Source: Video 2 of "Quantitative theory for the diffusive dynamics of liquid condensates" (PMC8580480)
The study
The authors develop a physical theory for how labelled molecules move inside, outside and across the boundary of liquid condensates, and compare it with fluorescence recovery after photobleaching (FRAP) of droplets made in vitro.

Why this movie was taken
It is the example for one synthetic system, a coacervate droplet of carboxymethyl-dextran and poly-L-lysine (CMD/PLYS); there are no cells. A small fraction of the polylysine carries FITC (green), so brightness reports unbleached labelled polylysine. The whole droplet was bleached; the movie starts a short lag afterwards. Left: spinning-disk confocal image at midplane, scale bar 5 µm. Middle: azimuthally averaged intensity against distance from the droplet centre (green) with a fit to a diffusion equation inside the droplet (black, Eq. 1); the dashed grey line marks an intensity offset, partly from incomplete bleaching. Right: the same data with a fit to the full model covering inside and outside (black, Eq. 6). Data near the droplet edge are left out. The printed clock runs from 1.00 to 11.03 s, about 0.03 s per frame.

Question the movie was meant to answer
How does fluorescence in the droplet change over space and time after bleaching, and how do the two models compare with the measured profiles?

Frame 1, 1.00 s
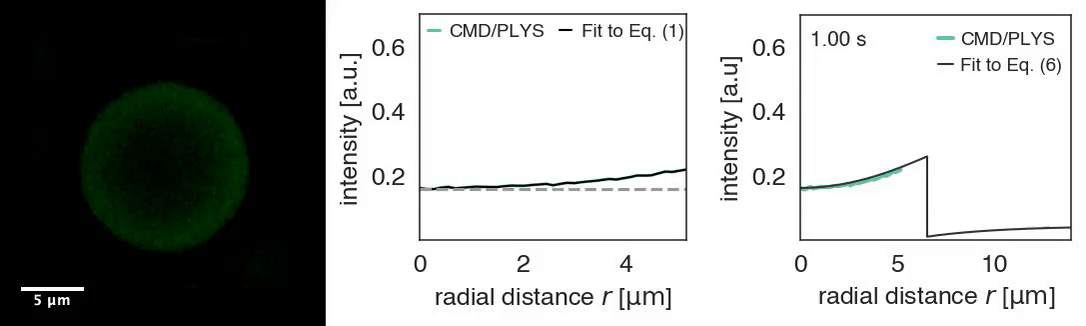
The droplet is a coacervate: positively charged poly-L-lysine and negatively charged CMD condense together into a polymer-rich liquid, about 13 µm across here, surrounded by a dilute phase. In related protein coacervates, ionic contacts break and re-form rapidly (PMC12167954), so polylysine can probably wander through the droplet and swap with chains outside while the overall composition stays constant. Bleaching does not remove polylysine; it only darkens its FITC. Because the whole droplet was bleached, recovery requires unbleached chains to diffuse in from outside, cross the interface and spread inward, while dark chains leave. The experiment therefore probes mobility inside, partitioning at the boundary and supply from the dilute phase.

Exchange has probably already begun by this first frame. The rim is brighter than the core, and the measured profile climbs from about 0.16 at the centre, level with the offset, to about 0.22 near 5 µm. Unbleached polylysine has thus probably entered the outer shell but barely reached the centre, although uneven bleaching could contribute. Eq. 1 traces even the noise of the data here, probably because it starts from the measured profile, so this frame does not test it. Eq. 6 is already smooth and lies on the centre, slightly above the data farther out. Outside, the full model infers a sharp drop at the interface, as expected for strong partitioning into the droplet, and a zone depleted of labelled chains beside it; no measured profile is plotted there.

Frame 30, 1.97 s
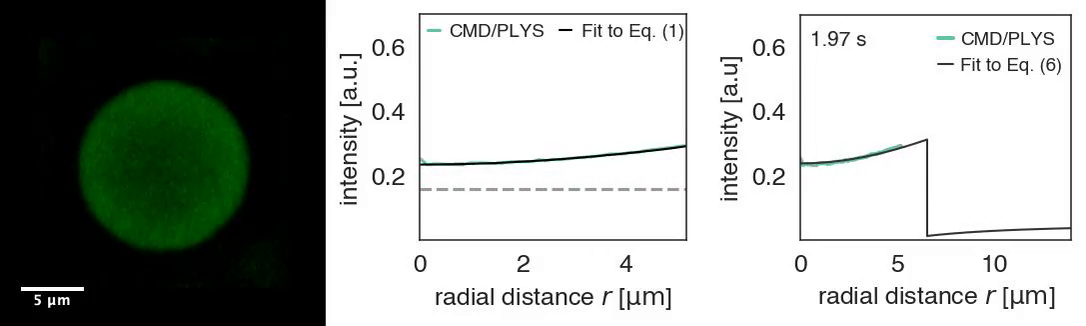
Unbleached polylysine has now reached the droplet centre, and chains spread inward about as fast as new ones enter. Between 1.00 and 1.97 s the measured intensity climbs steadily from about 0.16 to 0.24 at the centre and from 0.22 to 0.295 near 5 µm, so the profile rises almost in parallel while keeping its inward slope. That slope favours entry through the surface over spontaneous FITC recovery, which should brighten the interior without a gradient. The droplet's size is unchanged, consistent with exchange rather than growth.

The outer region is itself still filling, so supply across the interface or through the depleted dilute phase probably limits recovery. For a spherical droplet, this rise and curvature imply internal diffusion of very roughly 5 µm²/s.

Both models track the rise. Eq. 1 now gives a smooth curve that lies on the data, a real test of internal diffusion, while Eq. 6 deviates slightly more.

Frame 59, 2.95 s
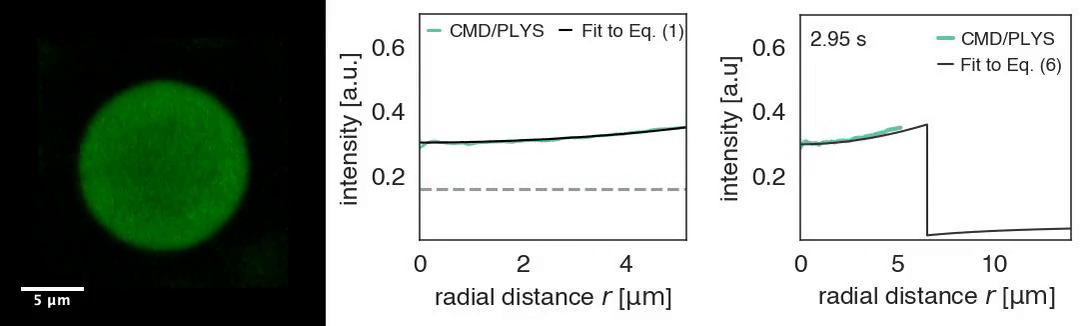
Unbleached polylysine continues to enter, but the net influx is easing and the droplet is mixing toward a more even distribution. Between 1.97 and 2.95 s the centre rises from about 0.24 to 0.305 and the region near 5 µm from about 0.295 to 0.35. Both gains are smaller than in the preceding second, and the centre is catching up slightly, so the dark core fades while the rim stays brightest.

Influx and inward slope are shrinking together, as expected if internal diffusion keeps pace with a weakening supply. The ratio of rise to slope again gives roughly 5 µm²/s, supporting the earlier estimate. The supply probably weakens because the droplet surface already holds more labelled chains, narrowing its difference from the distant dilute phase; the full model still infers depletion just outside.

Eq. 1 follows the interior almost exactly, whereas Eq. 6 now falls slightly below the data toward 5 µm, so it captures the recovery with a small mismatch.

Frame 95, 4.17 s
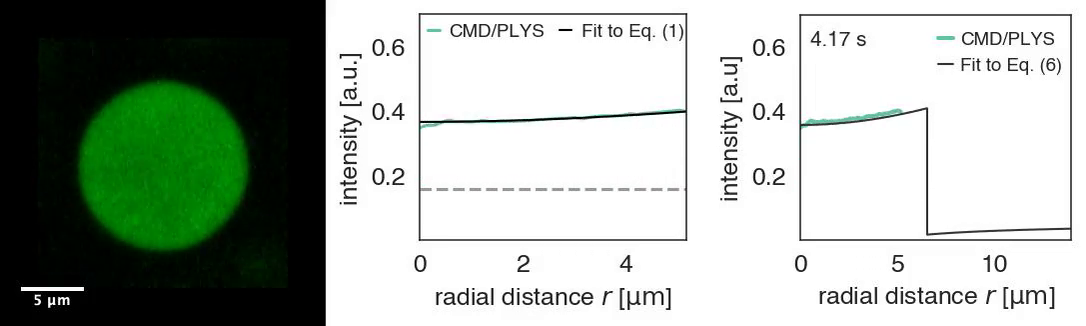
Labelled polylysine is still entering, but internal mixing now leaves only a shallow inward gradient. Between 2.95 and 4.17 s the centre rises from about 0.305 to 0.37 and the region near 5 µm from about 0.35 to 0.40. That is about 0.05 and 0.04 per second, slower than before, with the centre gaining slightly more, so the dark core nearly disappears.

With internal diffusion near 5 µm²/s, which this rise and slope again support, a droplet of this radius should even out in roughly a second. Recovery takes several times longer, so the interior probably stays close to balance with its supply, and delivery from outside sets the pace. The full model infers labelled polylysine more than tenfold scarcer just outside the interface, and still depleted there.

The surroundings in the image also brighten faintly, roughly a tenth as much as the droplet. The dilute phase may be refilling, but the rise exceeds the model's outside change and keeps step with the droplet, so stray droplet light probably contributes. A hazy patch about 11 µm from the droplet centre is probably an out-of-focus neighbour.

Eq. 1 remains on the data, apart from a noisy dip at the centre where few pixels are averaged. Eq. 6 now lies about 0.01 low across the interior, a small underestimate of uptake.

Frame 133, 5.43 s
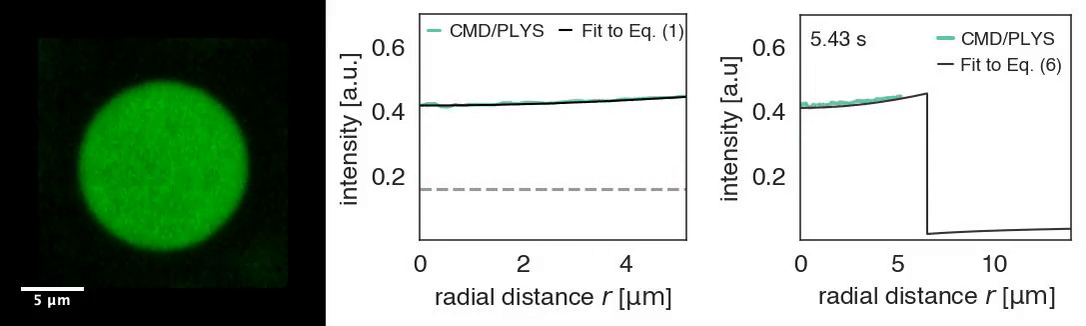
Polylysine exchange continues at a slackening pace, and the droplet is now close to internally mixed while still well short of full recovery. Between 4.17 and 5.43 s the centre rises from about 0.37 to 0.42 and the region near 5 µm from about 0.40 to 0.45, roughly 0.04 per second. A shallow gradient, about 0.03, persists because labelled chains still enter only at the surface.

The centre's rate of gain has about halved since the first interval, giving a relaxation time of roughly 4 to 5 s, against about 1 s for mixing inside. That gap again points to supply as the bottleneck. If diffusion through the dilute phase sets it, rather than interface resistance, the inferred partitioning would require tens of µm²/s outside, plausible for dissolved polymer; the movie alone cannot exclude resistance.

Eq. 1 stays on the data. Eq. 6 remains about 0.01 low, so its mismatch is no longer growing.

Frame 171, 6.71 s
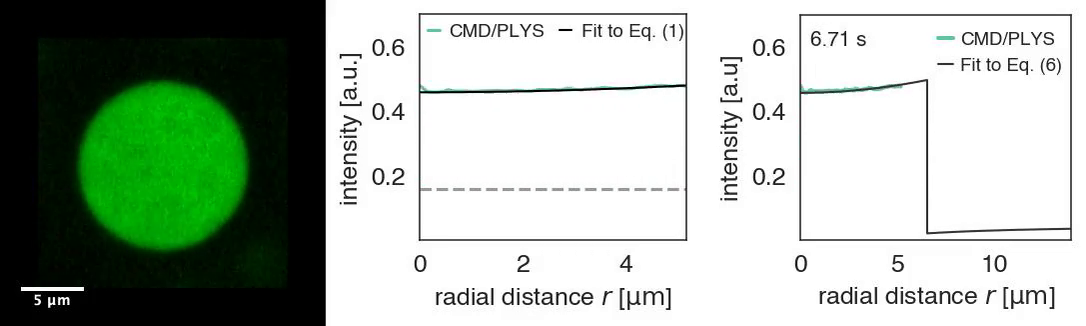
Labelled polylysine keeps replacing bleached chains, and net uptake is still slowing while the droplet remains almost internally mixed. Between 5.43 and 6.71 s the centre rises from about 0.42 to 0.46 and the region near 5 µm from about 0.445 to 0.48, roughly 0.03 per second. The inward gradient narrows to about 0.02, so slope and influx are still falling together, as a well-mixed interior fed from its surface should behave.

The slowing still fits a relaxation time of 4 to 5 s. Continued at that pace, intensity would level off near 0.6, although a slow refilling of the depleted dilute phase could stretch the tail and raise that value.

Eq. 1 stays on the data. Eq. 6 has nearly closed its gap, now only slightly low toward the centre, so measured uptake is slackening a little faster than the full model predicts. Limited local supply or bleaching during imaging could contribute, but the difference is close to the noise.

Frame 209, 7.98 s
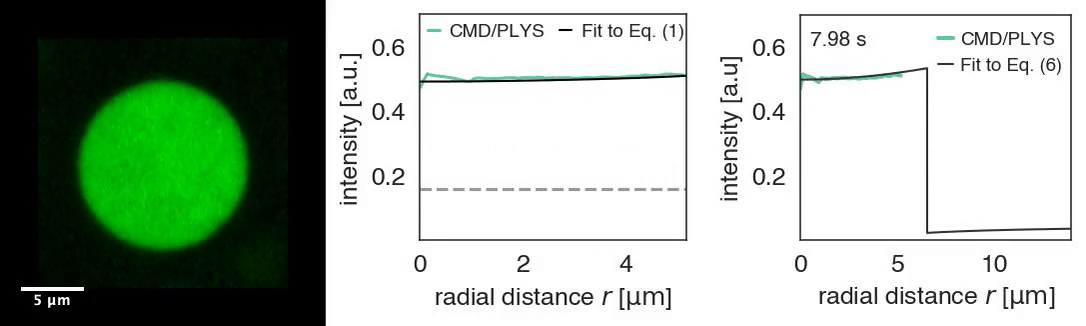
Labelled polylysine still enters the droplet, and the interior is now so well mixed that its inward gradient is barely above the noise. Between 6.71 and 7.98 s the inner region rises from about 0.465 to 0.50 and the region near 5 µm from about 0.48 to 0.51, roughly 0.025 per second.

That pace is about a quarter below the previous interval's, which is what a relaxation of 4 to 5 s predicts. The earlier plateau of about 0.6 therefore still holds, and a long tail, as expected if the depleted dilute phase refills slowly, is not yet needed.

The measured profile is slightly flatter than both fits: Eq. 1 now runs about 0.01 low over the inner region, while Eq. 6 lies slightly high near 5 µm. Internal mixing may be a little faster than fitted, but noise or slightly uneven illumination could produce so small a difference.

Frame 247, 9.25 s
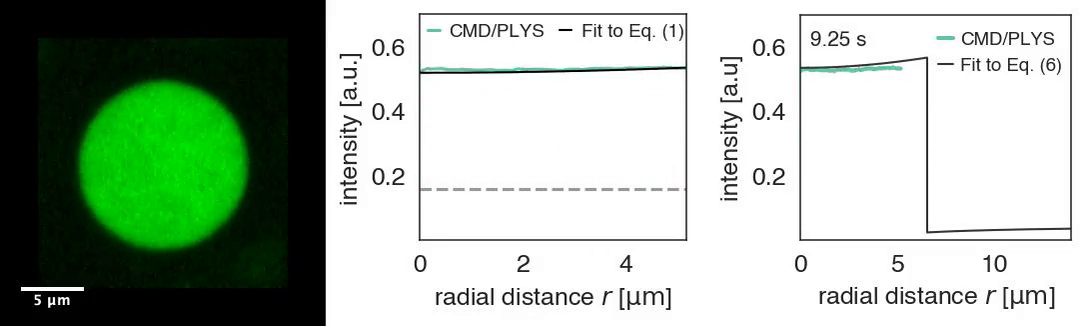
Polylysine exchange is running down: labelled chains still enter, but net uptake has slowed and the droplet interior is now nearly uniform. Between 7.98 and 9.25 s the measured intensity rises from about 0.505 to 0.53 across the plotted interior, roughly 0.02 per second. The droplet keeps its size. Uptake has slowed by only about an eighth since the last interval, where a relaxation of 5 s predicts nearly a quarter. This hints that recovery is stretching into a tail, though the difference is close to the reading error.

At this influx, internal diffusion of 5 µm²/s should leave a gradient of nearly 0.02, yet only about 0.01 remains. Internal mixing may be faster than estimated. The image itself dims outward by about 4% more than the plotted profile, so the plotted data were probably already corrected for uneven illumination. An error of 1 to 2% in that correction would hide this much gradient, and more so as the droplet brightens.

Eq. 1 stays within about 0.01, probably helped by taking its boundary values from the data. Eq. 6, which must predict the supply, now runs 0.015–0.02 high near 5 µm, so it overestimates late uptake there.

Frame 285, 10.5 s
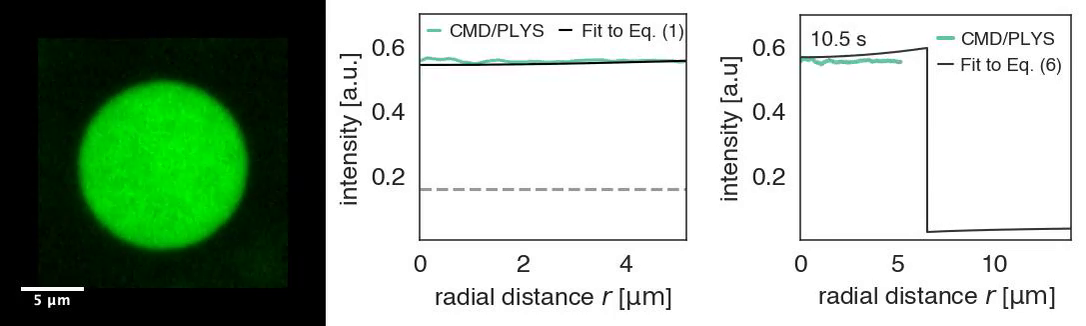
Polylysine exchange is still delivering labelled chains to an almost fully mixed droplet, and net uptake has not yet stopped. Between 9.25 and 10.5 s the measured interior rises from about 0.53 to 0.555, again roughly 0.02 per second, while the droplet keeps its size. Uptake has thus hardly slowed, whereas a 5 s relaxation should have cut it by more than a fifth. Recovery is therefore stretching into a slower tail, and its endpoint, at least about 0.63, cannot be fixed from here. A slowly refilling dilute phase could produce such a tail.

The profile is nearly flat, with about 0.005 of inward slope left where this influx and internal diffusion of 5 µm²/s predict nearly 0.02. Bleaching during imaging cannot explain the missing slope, since replacing lost label would require a steeper one. A small, constant error in correcting the illumination, or faster mixing, remains possible.

Eq. 1 is about 0.01 low at the centre and meets the data near 5 µm. Eq. 6 has climbed faster than the droplet, now about 0.01 high at the centre and nearly 0.03 near 5 µm. Real supply is thus probably weaker than modelled, perhaps because the surroundings hold limited labelled polylysine.

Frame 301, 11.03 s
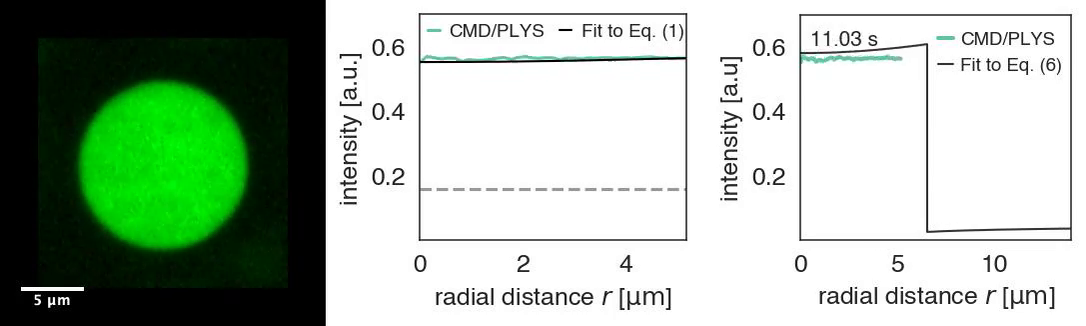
Labelled polylysine is still entering at the end of the movie, so exchange has not reached equilibrium. Over this half second the measured interior rises only from about 0.555 to 0.565, barely above the noise, but this matches the slow pace of the preceding seconds. The profile stays flat and the droplet keeps its size.

Over the whole movie the interior climbs from about 0.16–0.22 to 0.565 while its inward gradient vanishes. The droplet thus behaves as a liquid that mixes internally faster than its surroundings resupply it. The final level remains an extrapolation, and the movie cannot separate slow outside diffusion from interface resistance.

Eq. 1 stays within about 0.01, as expected for a model concerned only with motion inside. Eq. 6 remains 0.015–0.03 high, having earlier run low, so real supply fades sooner than it predicts. A limited reservoir or bleaching during imaging could explain this, yet the model captures the overall course of recovery.

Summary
The droplet is a polymer-rich liquid in which polylysine and CMD are held together by ionic contacts, which in related protein coacervates break and re-form rapidly (PMC12167954). Bleaching darkened FITC without removing polylysine, so recovery reports exchange: unbleached chains enter through the surface and spread inward while, presumably, dark chains leave. At 1.00 s labelled chains were enriched toward the rim (about 0.16 at the centre, 0.22 near 5 µm). By 2.95 s the centre had reached about 0.305 and the outer interior 0.35. The gradient then shrank to about 0.02 at 6.71 s, 0.01 at 9.25 s (near 0.53) and almost nothing by the end. Uptake slowed from roughly 0.075 to 0.02 per second, yet intensity was still creeping up at 11.03 s, near 0.565. The droplet stayed about 13 µm across, consistent with exchange rather than growth. Internal diffusion of roughly 5 µm²/s implies mixing within about a second, whereas recovery relaxed over about 5 s and then slowed further into a tail, so supply from outside probably set the pace.

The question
The movie answers the question clearly inside the droplet, but only partly outside. Fluorescence rises from the rim inward (1.00 and 2.95 s), then becomes nearly uniform as uptake slows (6.71 to 11.03 s). Eq. 1 stays within about 0.015 of the data, probably because measured values set its boundary. Eq. 6 must predict supply: it captures the overall course but runs slightly low from about 2 to 6 s, and 0.015–0.03 high at 11.03 s. Its interfacial drop and outside depletion remain untested, because no edge or outside profile is plotted. The surroundings in the image do brighten, roughly an eighth as much as the droplet and in step with it. That is more than Eq. 6 predicts there, so stray droplet light probably adds to any refilling of the dilute phase. Nor does the movie separate slow dilute-phase diffusion from interface resistance.

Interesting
1. The inward gradient flattens more than continued influx should allow: at 10.5 s, nearly 0.02 was expected and about 0.005 remained. Mixing could be faster than fitted, perhaps aided by internal flow. However, the plotted profile already seems corrected for outward dimming of the image, and an error of about 1.5% in that correction would reconcile all times with diffusion near 5 µm²/s. I favour that explanation, with moderate confidence. Imaging an unbleached droplet of the same size and bleaching a small central spot would test this.

2. Recovery is several times slower than internal mixing, so exchange with the surroundings probably limits it. I am fairly confident of that, but not whether dilute-phase diffusion or interface resistance is responsible. Varying droplet size would help: in theory, at fixed partitioning, recovery time scales with radius squared if diffusion limits it, but with radius if the interface does (PMC11424094). Outside diffusion could be measured by fluorescence correlation spectroscopy.

3. Late uptake falls behind Eq. 6. The companion recordings of PGL-3 and PLYS/ATP droplets show the same late overshoot by the model, so the cause is probably not peculiar to this droplet. A limited reservoir, competing droplets (a hazy, probably out-of-focus neighbour lies about 11 µm from this one's centre) or bleaching during imaging could each explain this. Confidence is moderate in the mismatch, low in its cause. Longer recordings, unbleached control droplets, lower laser power and varied droplet spacing would distinguish them.

